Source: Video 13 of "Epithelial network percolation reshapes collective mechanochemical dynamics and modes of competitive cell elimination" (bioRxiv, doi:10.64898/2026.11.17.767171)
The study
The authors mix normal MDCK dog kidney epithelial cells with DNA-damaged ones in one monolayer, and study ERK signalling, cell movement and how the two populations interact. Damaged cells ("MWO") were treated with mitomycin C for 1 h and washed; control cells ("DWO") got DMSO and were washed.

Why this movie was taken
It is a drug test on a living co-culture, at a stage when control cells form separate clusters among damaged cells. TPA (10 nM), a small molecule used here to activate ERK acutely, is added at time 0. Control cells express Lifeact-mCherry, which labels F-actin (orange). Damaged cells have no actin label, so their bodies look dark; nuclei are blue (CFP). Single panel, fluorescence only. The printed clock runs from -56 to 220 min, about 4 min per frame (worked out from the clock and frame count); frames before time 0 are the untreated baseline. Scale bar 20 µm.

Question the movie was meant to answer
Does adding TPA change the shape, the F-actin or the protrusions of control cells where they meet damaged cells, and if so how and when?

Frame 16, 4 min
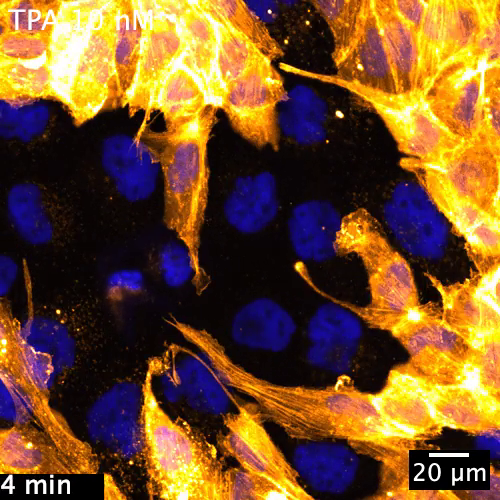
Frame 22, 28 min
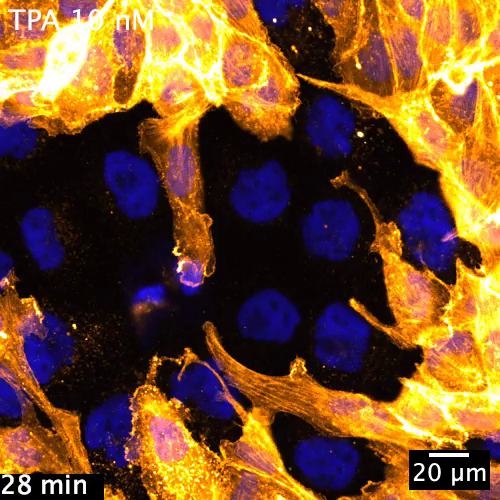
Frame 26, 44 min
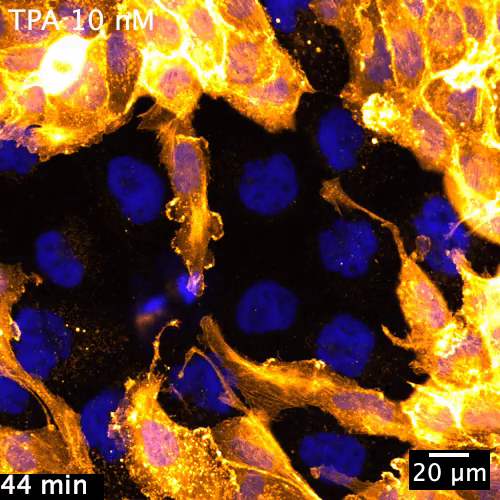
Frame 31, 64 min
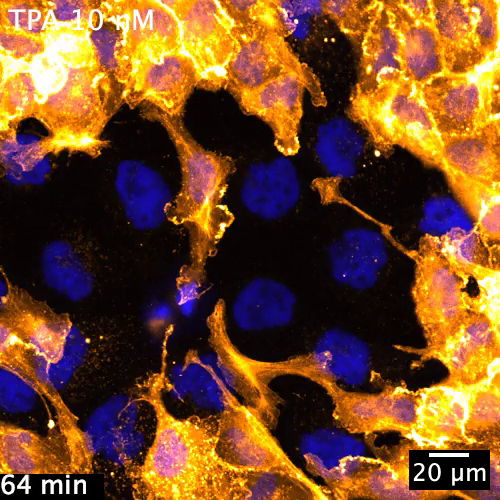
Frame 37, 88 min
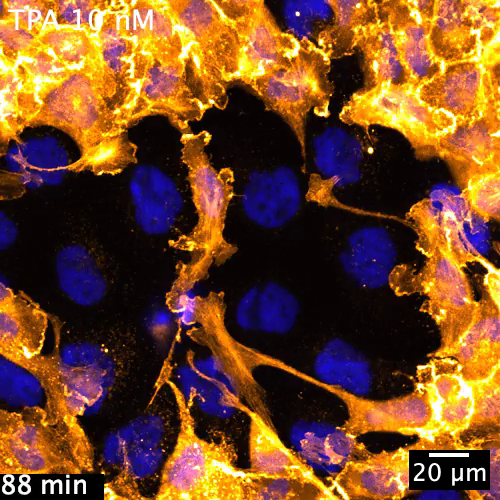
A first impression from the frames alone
Protrusion is uncoupled from invasion: the outline becomes much more ragged but control area does not grow. Seen, with values from the earlier notes: control cells cover about 48% of the field at 0 and at 220 min, with 50% the most, while outline relative to area rises by nearly half by 190 min. Individual lobes advance over damaged nuclei and then withdraw. Inference: TPA raises actin assembly without the stable adhesion or polarity needed for net advance, or damaged cells resist by occupying the substrate. Smooth, cable-lined boundary segments are largely lost, so the boundary tension that keeps the populations apart may be overridden locally without the populations mixing.

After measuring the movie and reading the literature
TPA ruffles cells; constant area hides local entry
In one TPA movie the control cells become strongly ruffled while their share of the picture stays near 48%, but that does not show they fail to advance: in the one damaged-cell patch tracked, their share about doubled while it fell elsewhere, and no test shows that TPA caused this.

What cannot be tested comes first. There is one TPA movie, one field and no vehicle control, so neither the cause of any advance nor its mechanism is established.

The claim has two halves: TPA makes control cells more ragged, and this raggedness fails to produce invasion. The first is real in this movie. The second does not follow.

Before TPA, clusters have smooth edges, stress fibres and a few long arms. Over roughly half an hour to an hour and a half after TPA, curled ruffles spread over them. Perimeter relative to area rises 43% by 184 min, and a measure ignoring small holes rises from about 1.3 to 1.55. With a strict threshold, however, the value is back at baseline by 220 min. Drift and focus do not explain the rise.

Ruffling increases inside clusters as well as near edges, so it is not confined to contact with damaged cells. It resembles known phorbol-ester ruffling (PMC5575509). Tension, adhesion and ERK activity are not read out here.

The flat area is real: 48.6% at 4 min, 47.4% at 220 min. But it is a total over an open, nearly confluent field. In a polygon of nine tracked damaged nuclei, control share rose from about 10% to 23% while it fell outside from 63.5% to 56%. Two of those nuclei tracked poorly; the hull of nine better-tracked nuclei gives 10% to 21%. By eye two control cells and several arms sit among damaged cells late on. A count of damaged neighbours separated by control actin showed no clear step, 6.4 to 9.5 of 16 pairs, so a sharp rise in mixing is not shown.

Nor can the gain be credited to TPA. Over the same interval, untreated Video 10 subsets changed by a median of +0.049, with a range up to +0.142 that contains the TPA values (median +0.118). Advance-and-withdraw is also not a TPA effect: newly gained pixels lasted as long before as after, which gives no support to weaker adhesion. With free space, PMA increases lamellipodia and closure of intestinal sheets (PMC3569445).

EGF did not reproduce the raggedness in 1 of 1 movies, although the authors report lamellipodia with both activators. Field, dose and drug are confounded.

The preprint already reports TPA-induced ruffling and lamellipodia and shows stills in Figs. 6J and S6D. Fig. S5 has no TPA data. What remains is a caution: in this field, constant area is not evidence of failed invasion. Vehicle fields tracked by damaged nuclei, with z-stacks, would settle whether TPA changes local entry.

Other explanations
1. Spontaneous arm growth and cell shuffling explain the local gain: about 60%. For: Video 10 untreated. Against: TPA median change is larger, but with 1 field each.
2. True uncoupling by weak adhesion or polarity: about 10%. For: flat area, near-balanced gain and loss. Against: local entry; gained pixels last as long or longer than before TPA; in intestinal sheets with free space PMA speeds closure and raises focal adhesions. No adhesion marker here.
3. Damaged cells resist by holding substrate: about 35% as a contributor to flat area. A confluent sheet conserves area unless cells are removed, overlapped or leave the field. Untested.
4. Overridden boundary tension: about 15%. For: smooth edges are lost. Against: interiors ruffle too. No myosin or tension readout.
5. Threshold or display artefact: under 5% for the rise in ruffling; likely affects the late raggedness value.
6. Stage jump or medium addition: under 5%; the change builds over about 28-90 min, and Video 14 has a 5.8 px jump without raggedness.

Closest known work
Nearest: the source preprint (10.64898/2026.11.17.767171, opened). Same movie and the same ruffling and lamellipodia; it gives no advance or area analysis that I found.
PMC5575509 (passages opened): PMA raises ruffling for 2 h then it declines, with a brief fall in stress fibres. Same drug class and actin response; other cells, no competition.
PMC3569445 (passages opened): PMA enlarges lamellipodia and speeds wound closure in intestinal sheets. Same drug class; free space and 4-24 h.
PMC7407199 (abstract only): WAVE complex balances protrusion and adhesion; background.
Left as new: only the measurement that a constant field area coexists with local gain, in one field, not attributable to TPA.

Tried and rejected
Whole-field perimeter alone: holes and threshold alter its late value. Damaged-neighbour pairs separated by Lifeact: no clear step, 6.4-9.5 of 16; counts against a sharp rise in mixing. Nuclear coverage as steady undercutting: 0.016 to 0.114, then 0.05-0.06, from a few nuclei. Polygon measure in Video 14: too many missed tracks. Attribution of local gain to TPA: failed against untreated Video 10.

